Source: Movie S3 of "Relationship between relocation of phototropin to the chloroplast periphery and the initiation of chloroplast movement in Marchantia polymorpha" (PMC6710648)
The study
The authors ask how the location of the blue-light receptor kinase phototropin relates to chloroplast movement in cells of 0-day-old gemmae (just taken from the gemma cup) and 1-day-old gemmalings (cultured 24 h on agar).

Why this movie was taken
It is one of six time-lapse recordings testing three treatments at both ages: weak blue light at 22°C (accumulation test), strong blue light at 22°C (avoidance test) and weak blue light at 5°C (cold-avoidance test). By file order this is probably the 5°C test on a 0-day-old gemma, but the caption is empty and the frames carry no label, so age and treatment are unsure. Plants are presumably wild-type Tak-1, held still in a hydrogel. It is a single greyscale transmitted-light view under red observation light, with no fluorescent marker. The white circle marks the blue-irradiated area. Scale bar probably 10 µm, as in the matching figure. Frame interval and duration are not given.

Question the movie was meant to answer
Do chloroplasts change position relative to the irradiated area, and if so, how?

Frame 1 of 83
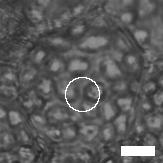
The system is a single green cell of a *Marchantia* gemma or young gemmaling, with its chloroplasts held in a thin layer of cytoplasm between the plasma membrane and the vacuole. Curved walls enclose a cell roughly 35 µm across (if the bar is 10 µm), with neighbours on several sides. Many bodies a few micrometres wide crowd its face; the pale patches are probably chloroplasts, but chlorophyll absorbs red light, so some could be gaps between darker plastids.

From other work, *Marchantia* has one phototropin. Blue light excites its LOV domains and activates its kinase, and chloroplasts then move in a way that needs actin. The short actin filaments that steer chloroplasts in *Arabidopsis* were looked for in *Marchantia* and not found, so the motor arrangement is unsettled (PMC5045877). Weak light draws chloroplasts in for photosynthesis, while strong light drives them away, limiting photodamage. Cold makes weak light trigger avoidance, because photoactivated phototropin decays more slowly and stays active longer.

The spot, about 10 µm wide, tests this within one cell: chloroplasts should enter it under accumulation and clear it under avoidance, with those outside as a reference. If this is the 5°C test, clearing is expected, provided the cell is old enough: relocation is reported to begin as phototropin gathers around the chloroplasts (PMC9802274).

For now, chloroplasts appear spread across the cell face, without an obvious ring or cluster around the spot. The spot itself holds both pale and dark structures, some crossing its border, so it is not empty. One frame cannot show whether anything is moving.

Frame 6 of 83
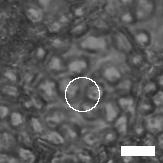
The cell has not yet mounted a directed response at the beam, but one part of its face may already be starting to move: the row of chloroplasts near the lower wall shifts toward that wall by roughly 1 µm. The structures in the spot hold their places. Call its two flanking chloroplasts A, on the side of the sharply outlined wall, and B, on the opposite side, with C at the spot's lower edge and the dark gap between A and B. The changing texture within A comes and goes, so it is probably focus or tilt.

Elsewhere, several probable chloroplasts shift by about 1 µm and change outline in mixed directions. One beyond the spot on A's side rounds up and slips nearer the spot's level, and those on B's side show no net shift. Some bodies in unirradiated neighbours also jostle by up to about 1 µm, although the neighbouring tissue as a whole barely shifts. Slow cytoplasmic motion, chloroplast tilting and a little focal drift could explain most of this, and less easily the shared motion of the lower row.

Phototropin may already be active, since movement can lag signalling by minutes, but with unknown timing neither accumulation nor avoidance can be ruled out.

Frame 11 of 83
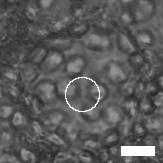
The cell now starts to spread its chloroplasts outward, on all sides at once and not only at the beam. Across the face around the spot they shift away from it by an average of about 0.6 µm, and individual ones by 1–2 µm, while neighbouring cells show no outward shift. That favours a response of this cell over whole-sample drift, although sharper dark rims show that focus also changed.

At the beam the movement is small. The pale centre of C, at the lower edge, slips about 1 µm outward across the border, but its outer rim, already outside, hardly advances. A edges outward by just under 1 µm and now straddles the border. B barely moves and still overlaps the edge, while the space between A and B stays clear. These pale bodies move as rounded units, supporting their identity as chloroplasts.

Spreading fits the beginning of avoidance, probably set by activated phototropin, perhaps with scattered blue light reaching beyond the spot. In *Arabidopsis*, short actin filaments gather at a chloroplast's leading edge to move it; in *Marchantia* movement also needs actin, but such filaments were not detected (PMC5045877). Clearing would fit weak light at 5°C, but strong light would look the same.

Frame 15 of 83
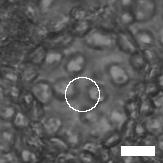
The cell keeps spreading its chloroplasts outward, but the beam clears unevenly. For most of the interval A straddles the border, its outer rim holding its new position. In the last step, A, B and C change together: A's pale centre flips mostly inside, although its outer rim draws in by only about half a micrometre; B's edge shifts slightly outward while still overlapping the border; and C loses its crisp outline and lies up to 1 µm farther out. Neighbouring cells do not jump at that step, so the sample did not move. Chloroplasts on the thin cytoplasm there probably tilted or were jostled together, and this single step should not be read as A turning back.

Several chloroplasts that were never in the spot also move roughly 1–2 µm outward on different sides, while the one just above the spot stays almost still and many in neighbouring cells hold position. This favours a response within the irradiated cell over whole-sample drift. Scattered blue light probably reaches phototropin near these chloroplasts, though a signal spreading from the spot or ordinary cytoplasmic motion could also contribute. Attachment to the cell cortex may differ between chloroplasts, explaining the uneven response.

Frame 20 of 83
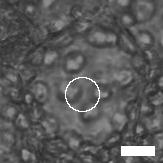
The cell keeps moving its chloroplasts outward, but the beam is still not cleared, because one chloroplast leaves it as another enters. A, whose pale centre lay mostly inside before, crosses the border early in the interval and then creeps, ending about 1.5–2 µm outward with only its edge in the spot. B slides inward by about 1 µm, so its slight outward shift was not sustained. C stays outside, against the border.

A and B move the same way, so cytoplasmic flow or actin-linked wandering may be carrying them, rather than each steering from the light. Yet others in the cell move about 1 µm toward different walls, while several in the neighbouring cells stay put, which argues against stage drift. Avoidance remains the better reading, probably with phototropin biasing movement over random motion. The inward mover is real counter-evidence, and a turnaround would strengthen the case.

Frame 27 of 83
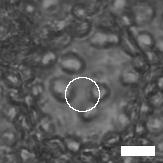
The cell now shows the turnaround that avoidance needed: B, which had wandered into the beam, reverses and leaves. It moves about 2 µm outward, mostly in the first part of the interval, then slows with most of its pale body outside and its dark edge still overlapping the beam. The beam's centre is now largely free of chloroplast bodies.

A first stays outside, then slips back by just under 1 µm to straddle the border. C barely moves. A and B again shift the same way, so flow or actin-linked wandering still contributes.

However, chloroplasts farther out move about 1 µm or more toward opposite walls, the largest of them one beyond the spot on A's side, while several in neighbouring cells hold position. This spreading argues against stage drift and supports a cell-wide avoidance bias, probably from phototropin activated by the beam or scattered blue light. Chloroplasts pausing at the border suggest the outward drive weakens there, but that is a guess.

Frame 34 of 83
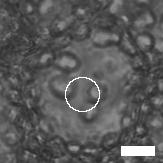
The cell keeps shifting chloroplasts from its exposed face to its side walls, but clears the beam itself no further. The clearest mover was never in the spot: the chloroplast beyond it on A's side edges outward, then disappears as a separate round body by the middle of the interval, probably merging with the crowd along that wall or turning edge-on. The one above the spot also withdraws by about 1 µm.

At the border, by contrast, A rocks across the edge and ends about 1 µm farther in, with its pale body mostly inside. B and C barely move.

This weakens the reading of the spreading as a beam-driven bias, since the most irradiated chloroplasts lag behind. Scattered light activating phototropin remains possible, but cooling or near-darkness outside the beam could also favour side-wall positions; in *Marchantia*, darkness alone sends chloroplasts to the walls shared with neighbouring cells (PMC9802274). Perhaps stronger anchoring, or competing accumulation and avoidance signals, holds the border chloroplasts.

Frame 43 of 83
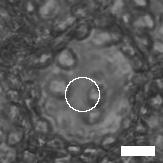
The cell resumes clearing the beam, from two sides. B backs out gradually by about 1 µm, leaving its pale body outside and little of its dark edge in the spot. C, long parked at the border, starts a slow creep in the second half of the interval, about 1 µm outward and slightly sideways. A stays put, mostly inside. A and B no longer move together, so shared cytoplasmic flow explains this interval less well than separate steering or anchoring of each chloroplast.

The chloroplast above the spot also rounds up and shifts about 1 µm toward the nearby wall, where the cell's edge becomes clearer. It may be tilting as it moves, and slight refocusing may exaggerate the change. Beyond the upper walls, the visible strips of neighbouring cells become more crowded with pale bodies while this cell's face stays empty; those chloroplasts may be gathering along the shared walls.

The slow exits partly restore the case for avoidance that the lagging border chloroplasts had weakened. Local phototropin signalling probably biases actin-dependent movement, but the chloroplast still in the beam shows that the response is incomplete. It may be held by stronger anchoring, or slowed by cold if this is the 5°C test.

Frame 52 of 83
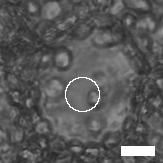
The cell makes its clearest step of avoidance since the early spreading, with two chloroplasts on different sides of the beam withdrawing. C keeps creeping toward the lower wall through the interval and speeds up at its end, about 3 µm in all, leaving a clear gap from the border. B backs out by another 1 µm or so, and its dark edge no longer overlaps the beam. The chloroplast above it shifts only about half a micrometre toward its side wall.

Many bodies in neighbouring cells shift slightly together, so some sample drift is likely, but it amounts to a few tenths of a micrometre; B goes against it and C far exceeds it.

C's slow creep followed by a faster run looks less like sudden release from an anchor than like a gradually growing pull or loosening hold, probably from phototropin signalling acting on actin. A still sits mostly inside and has only begun to slide along the border in the same direction as C, so the hold seems to differ between individual chloroplasts.

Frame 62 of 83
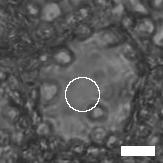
The cell now completes the clearing of the beam, as the last chloroplast inside finally leaves. It slides about 4 µm toward the lower wall, moving steadily through the first part of the interval, then slowing once its pale body is outside; only its dark rim still overlaps the border. The chloroplast ahead of it moves about 3 µm the same way and reaches the lower wall, while the one on the opposite flank withdraws 1–2 µm toward its own side wall. Neighbouring cells shift less and not in this pattern, so drift cannot explain it.

This makes avoidance the best reading: the stubborn chloroplast was delayed, not permanently anchored. Its exit was not by the shortest route through the nearby border, and it followed the one below, so local flow or shared actin tracks may shape the path while phototropin biases the outcome. Slowing at the border fits weaker light there, though that is a guess. Clearing alone still cannot distinguish cold avoidance from a strong-light response.

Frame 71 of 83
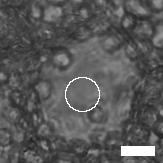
The cell now holds the beam clear, and no chloroplast re-enters it. The last to leave settles only about 1 µm farther out, with its dark rim now barely touching the border. Having run quickly while inside and nearly stopped just outside, it fits an outward drive that falls off with the light, though this remains a guess.

The chloroplast on the opposite flank keeps withdrawing, gaining about 1.5 µm toward its side wall, mostly in the first half of the interval and against a slight shift shared by neighbouring cells. The one ahead of the last leaver loses its round outline at the lower wall, probably by turning edge-on or slipping deeper.

Not everything moves outward: a chloroplast near the upper wall rounds up and edges perhaps 1 µm inward without approaching the beam. Focus also changes, so tilting may explain part of this. Phototropin probably maintains the exclusion locally, while chloroplasts farther away remain freer to wander.

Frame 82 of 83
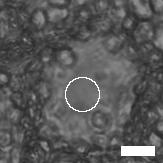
The cell keeps the beam free of chloroplasts and widens the cleared zone slightly. The last chloroplast to leave waits just outside for the first half of the interval, then moves another 1–1.5 µm toward the lower wall and opens a small gap from the border. Neighbouring bodies shift by only about half a micrometre, so drift accounts for only part of this. My earlier reading that it had nearly stopped outside was really a pause, which weakens the idea of an outward drive ending at the border; scattered light or lasting phototropin activity may continue it.

The chloroplast near the upper wall slides sideways by about 1 µm and changes outline, but comes no closer to the beam, consistent with tilting and ordinary wandering. The one on the opposite flank holds its place.

Across the movie, uneven individual exits, one reversal and sustained exclusion together support avoidance. Phototropin probably biases actin-based movement, but these positions alone cannot separate cold avoidance from a strong-light response.

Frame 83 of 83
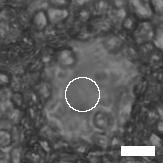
The cell ends the recording with the beam still free of chloroplasts, and over this single step nothing clearly changes. The last chloroplast to leave sits just outside, shifted sideways by about half a micrometre, as a slight tilt or ordinary wandering could do. The chloroplasts on the opposite flank and near the upper wall hold their places. Fine texture in the crowded cytoplasm next door changes, but this is probably focus and small organelle motion.

Much of the cell face around the beam is also nearly empty, with only a few round chloroplasts left on it and the rest probably along the side walls. My last summary should therefore be more cautious: the exits from the beam and the lack of re-entry fit phototropin-driven avoidance, but a cell-wide move to the side walls, from scattered light, cold or near-darkness, could have contributed. The neighbours are only a partial control: the strips of them in view beyond the upper walls are crowded, not cleared, which could mean that they lack this cell's response or that their own chloroplasts have gathered along the shared walls. Accumulation is clearly not what happened. Separating these causes would need a whole unirradiated cell under the same conditions.

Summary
In this *Marchantia* cell, chloroplasts sit in thin cytoplasm around the vacuole. From other work, phototropin senses blue light and movement needs actin, although the short filaments seen in *Arabidopsis* were not found in *Marchantia* (PMC5045877). No frame interval is given, so times are frame numbers; the same group later imaged such responses once a minute for 90 minutes (PMC9802274), so this may be well over an hour.

At frame 1, chloroplasts crowd the cell face and overlap the beam. The lower row starts toward its wall by frame 6, and by frame 11 chloroplasts on all sides are spreading outward. Clearing of the beam is slower and uneven: by frame 20 one flanking chloroplast (A) backs to the border while the other (B) wanders in, and by frame 27 B has reversed by about 2 µm. By frame 34 much of the face outside the beam has emptied, yet three chloroplasts linger at its border. B and the lower one (C) draw away gradually over frames 34–52, and A, the last inside, slides out about 4 µm by frame 62, leaving only its rim overlapping. No chloroplast re-enters through frame 83, and A moves slightly farther out.

Avoidance probably limits light absorption by the chloroplasts, but the movie does not measure that benefit.

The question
The movie partly answers it. Chloroplasts clearly change position: bodies in or across the beam at frames 1, 15 and 34 are outside by frame 62, and the spot stays clear at frame 83. The reversal between frames 20 and 27 and the lack of re-entry support avoidance; accumulation did not occur. Among the paper's companion recordings, one shows chloroplasts gathering in the spot, another shows it clearing, and three at the plant's edge keep chloroplasts in the spot to the end. Since relocation is reported to begin once phototropin gathers around chloroplasts in cultured gemmalings (PMC9802274), this responding cell is more likely a 1-day-old gemmaling than a fresh gemma, but that is an inference.

The cause is less clear. Chloroplasts also left the unirradiated face, before those at the beam, so a cell-wide move to the side walls could contribute. The outcome fits cold avoidance, but strong light could give the same result. Without confirmed treatment and age, or a whole unirradiated control cell, the movie cannot separate these.

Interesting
1. The face outside the beam empties before the beam does, starting within the first frames; the outward shift is largest over frames 6–11 and most of the face is clear by frame 34. Neighbouring cells show no such outward shift, and the strips of two of them beyond the upper walls instead become more crowded from about frame 30. Scattered light may drive the irradiated cell's shift, while cold or near-darkness, which also sends chloroplasts to shared walls, may act on all of them. I am fairly sure of the pattern, unsure of the cause. Test: compare unirradiated cells and *phot* mutants at 5°C and 22°C.

2. The border chloroplasts leave late and differently (frames 34–62). The lower one creeps from about frame 37 and speeds up near frame 50, just as the last one begins to slide after it instead of taking the shortest way out. This could mean a loosening hold, then shared actin or flow. Confidence is moderate for the timing, low for the mechanism. Test: track many cells with an actin reporter, with and without actin inhibitors.

3. The last leaver pauses outside, then moves farther out (frames 71–82). Phototropin signalling may outlast exposure, or scattered light may extend it; drift explains part of the shift. Confidence is low. Test: switch the beam off at exit, and measure light beyond the border.

